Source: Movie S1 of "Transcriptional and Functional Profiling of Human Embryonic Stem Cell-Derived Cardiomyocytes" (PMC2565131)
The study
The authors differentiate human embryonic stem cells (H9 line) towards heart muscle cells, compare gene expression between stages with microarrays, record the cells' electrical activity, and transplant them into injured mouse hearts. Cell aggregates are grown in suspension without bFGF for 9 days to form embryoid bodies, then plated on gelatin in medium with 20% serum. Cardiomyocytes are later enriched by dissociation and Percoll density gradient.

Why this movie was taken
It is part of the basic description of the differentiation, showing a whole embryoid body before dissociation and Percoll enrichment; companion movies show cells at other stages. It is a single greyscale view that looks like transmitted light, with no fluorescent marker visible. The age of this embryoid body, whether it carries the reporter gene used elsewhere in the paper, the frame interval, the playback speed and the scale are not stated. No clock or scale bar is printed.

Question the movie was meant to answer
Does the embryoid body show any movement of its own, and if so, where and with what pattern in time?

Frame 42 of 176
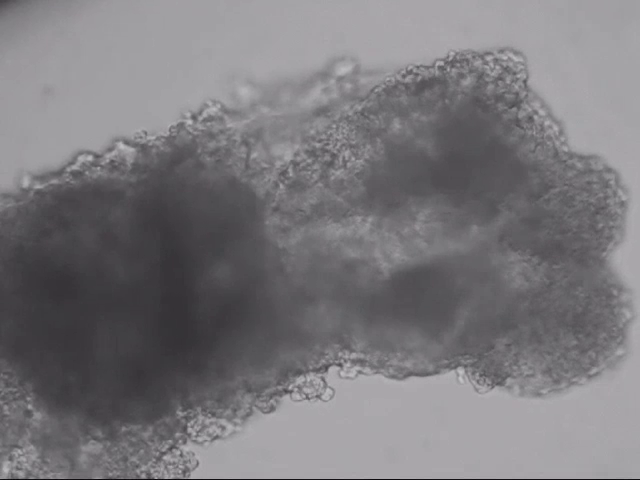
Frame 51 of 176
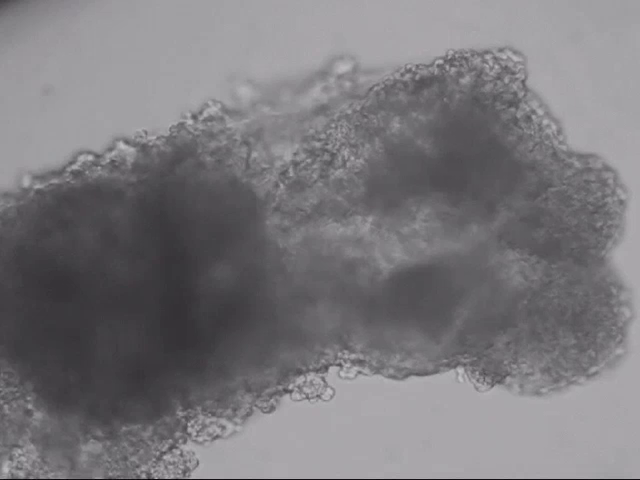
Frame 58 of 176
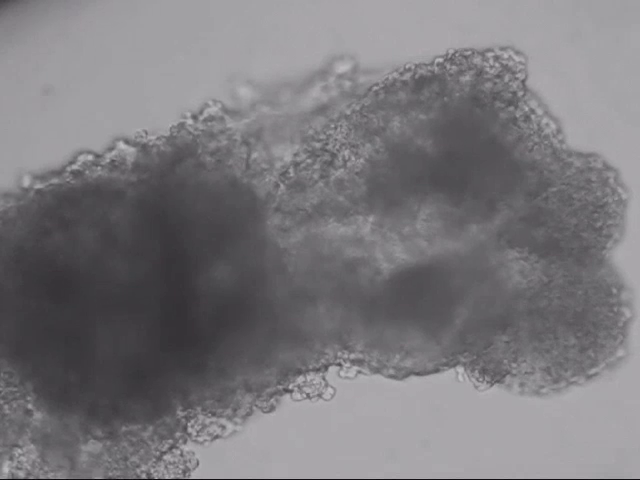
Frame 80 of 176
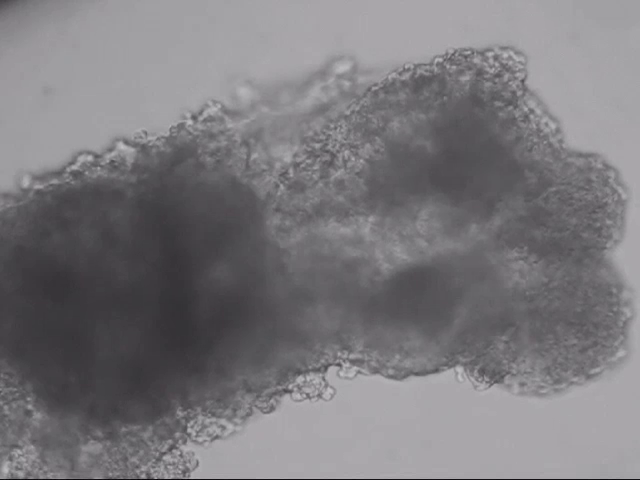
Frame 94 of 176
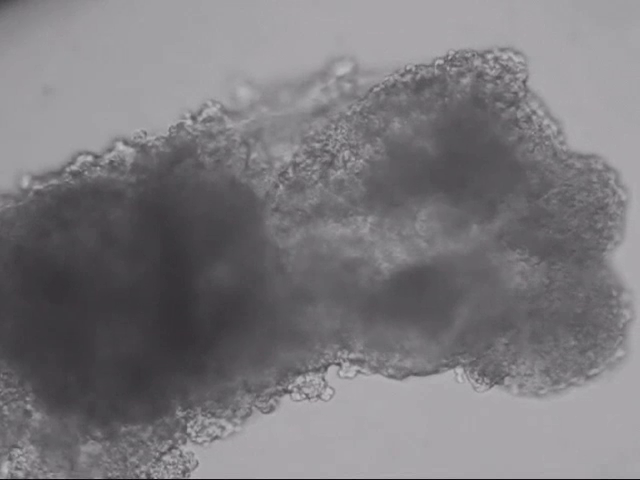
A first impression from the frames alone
The lower lobe and pale inter-patch tissue are still being pulled while the upper lobe already relaxes, in all three beats. Seen in frames (displacements in the notes): the upper flank peaks first, while the lower lobe and pale tissue reach their furthest point about five to ten frames later, at about frames 47-51 and 106-108 and, in the third beat, up to about 167. For part of each cycle neighbouring regions move in opposite senses, so tissue points probably follow loops and do not simply retrace their path. Established: excitation order and displacement order can differ in human cardiomyocyte sheets (PMC7511828). Inference: the lag could come from viscous passive tissue, from slow or late electrical activation of a second contractile area, or from relaxing tissue being stretched by neighbours that are still shortened. The repetition makes it a fixed property of this tissue and not noise.

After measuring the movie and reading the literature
Parts of a beating cell cluster lag
In 3 of 3 beats of one stem-cell aggregate the whole moving part starts almost together, but a pale central zone and the lower lobe reach their furthest point about 4 and 9-11 frames after the upper flank, so points travel round loops; the cause, probably unequal pieces of muscle and passive tissue pulling on each other, is untested.

What decides the cause, calcium or voltage imaging with pacing, cannot be run on this movie. The movement itself can be tested.

The body beats three times, about every 58 frames, while its dense left mass hardly moves. I tracked it two ways after subtracting still patches. In 3 of 3 beats the upper right flank peaks 8-10 frames after onset, the pale centre at 12-14 and the lower lobe at 18-20; by then the flank is back to about 40% of its peak. Points follow loops, and maps of loop area correlate above 0.9 between beats. The first reader saw a real thing, in a minority of the tissue: 274 of 1,377 overlapping grid points are late (+12 or more) in all beats, 755 are early. It is not strictly upper against lower, since the upper dense patch also swings late, and the lobe turns from down to left and does not simply lag.

Tracking does not create the lag. Rest frames warped with one synchronous motion gave nearly equal peaks (+8 to +11); adding the measured second motion restored the late lobe and pale zone.

That control also corrects my first account: if all tissue shortened with one time course, geometry alone could not delay any part. Local timing differences are needed, and they are small. Shortening starts within one or two frames at nearly all sites, but the neck reaches half shortening two frames late, and a band at x=330-400 is stretched first and shortens by about 1% late. A second strain mode, 4.8% of variance, repeats in all beats. In the lobe the main movement is small, so this second component is as large as the first (1.10 against 0.14 at the flank). This cancellation does not order the whole map (r=-0.15).

My inference, about 60%, is unequal patches that start together but differ in duration, coupled through passive tissue. Viscous lag fits the pale zone's horizontal motion, and late activation fits the lobe's horizontal motion, but both fail on vertical motion. The paper's 2-5% troponin-positive cells fit much passive tissue; neither the passages nor the figures and supplements opened show motion.

Loops occur in 2 of 2 companion movies, though peak-time maps repeat weakly there. Nearest in print are cell sheets with several contraction sites and likely central stretch (PMC7511828) and conserved hysteresis loops on hearts (PMC5387404). New is only this case: one embryoid body, three beats, the third touched by a field shift, no scale or clock.

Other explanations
1. Viscous lag of passive tissue as main cause (about 18%). For: pale-zone x fits as a low-passed main motion (R2 0.94-0.96, tau 4-5 frames). Against: lobe y and pale2 y fit badly (0.32-0.34), and the lobe turns, which one driver through one filter does not give. A viscous part alongside the favoured reading is not excluded.
2. Late electrical activation of a second contractile area (about 15%). For: the neck's 2-frame delay and early stretch followed by late shortening at x=330-400; a 9-frame delay fits lobe x (R2 0.90). Against: 15% onset within 1-2 frames at nearly all sites; the same delay fits lobe y poorly (0.45). Conduction in hiPSC-CM sheets is 0.19-0.23 m/s (PMC7511828), but with no scale or frame interval no delay can be computed here. The deciding test, pacing with calcium imaging, cannot be run.
3. Out-of-plane tilt or swing (about 6%). Against: small sharpness change, two trackers agree, strain modes repeat. Not excluded as a contribution.
4. Dish movement, codec or tracking noise (<1%). Against: near-zero rest loop area, still references, and the synthetic synchronous control.

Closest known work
Nearest, PMC7511828 (opened): hiPSC-CM sheets; contraction starts at multiple sites, relaxation starts centrally, centre suggested to be passively stretched. Same: regional mechanical order and central stretch. Left as new: the per-point loops and the lobe/pale lag in one unpatterned 3D embryoid body, with the small second strain mode.
PMC5387404 (opened): tracked heart surface follows a well-conserved "hysteresis loop" each beat, credited to viscoelasticity. Differs: whole heart, no lobe lag.
PMC10643565 (opened): optical flow of 3D hiPSC-CM clusters; contraction characteristics differ with depth and orientation. No lobe lag in the passages read.
PMC3984432 (opened): sector-wise motion of single iPSC cardiomyocytes without a main axis. Differs in scale.
PMC10716988 (abstract only): electrical disparity gives early shortening then rebound stretch; a lead for rival 2 only.
PMC8178324 (abstract only): synchronised intervals in hES-CM clusters; not within-beat timing.

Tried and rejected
Rejected: geometry with one shared strain time course (rank-1 control; repeated second strain mode); single low-pass or single delay as full explanations; codec, dish shift and large focus change. A general rule that points with small main motion lag most is weak (r=-0.15). A first flow run failed for memory and was replaced. Segment traces at y=310 and some at y=345 were too noisy for timing. Flow in the empty background was masked.

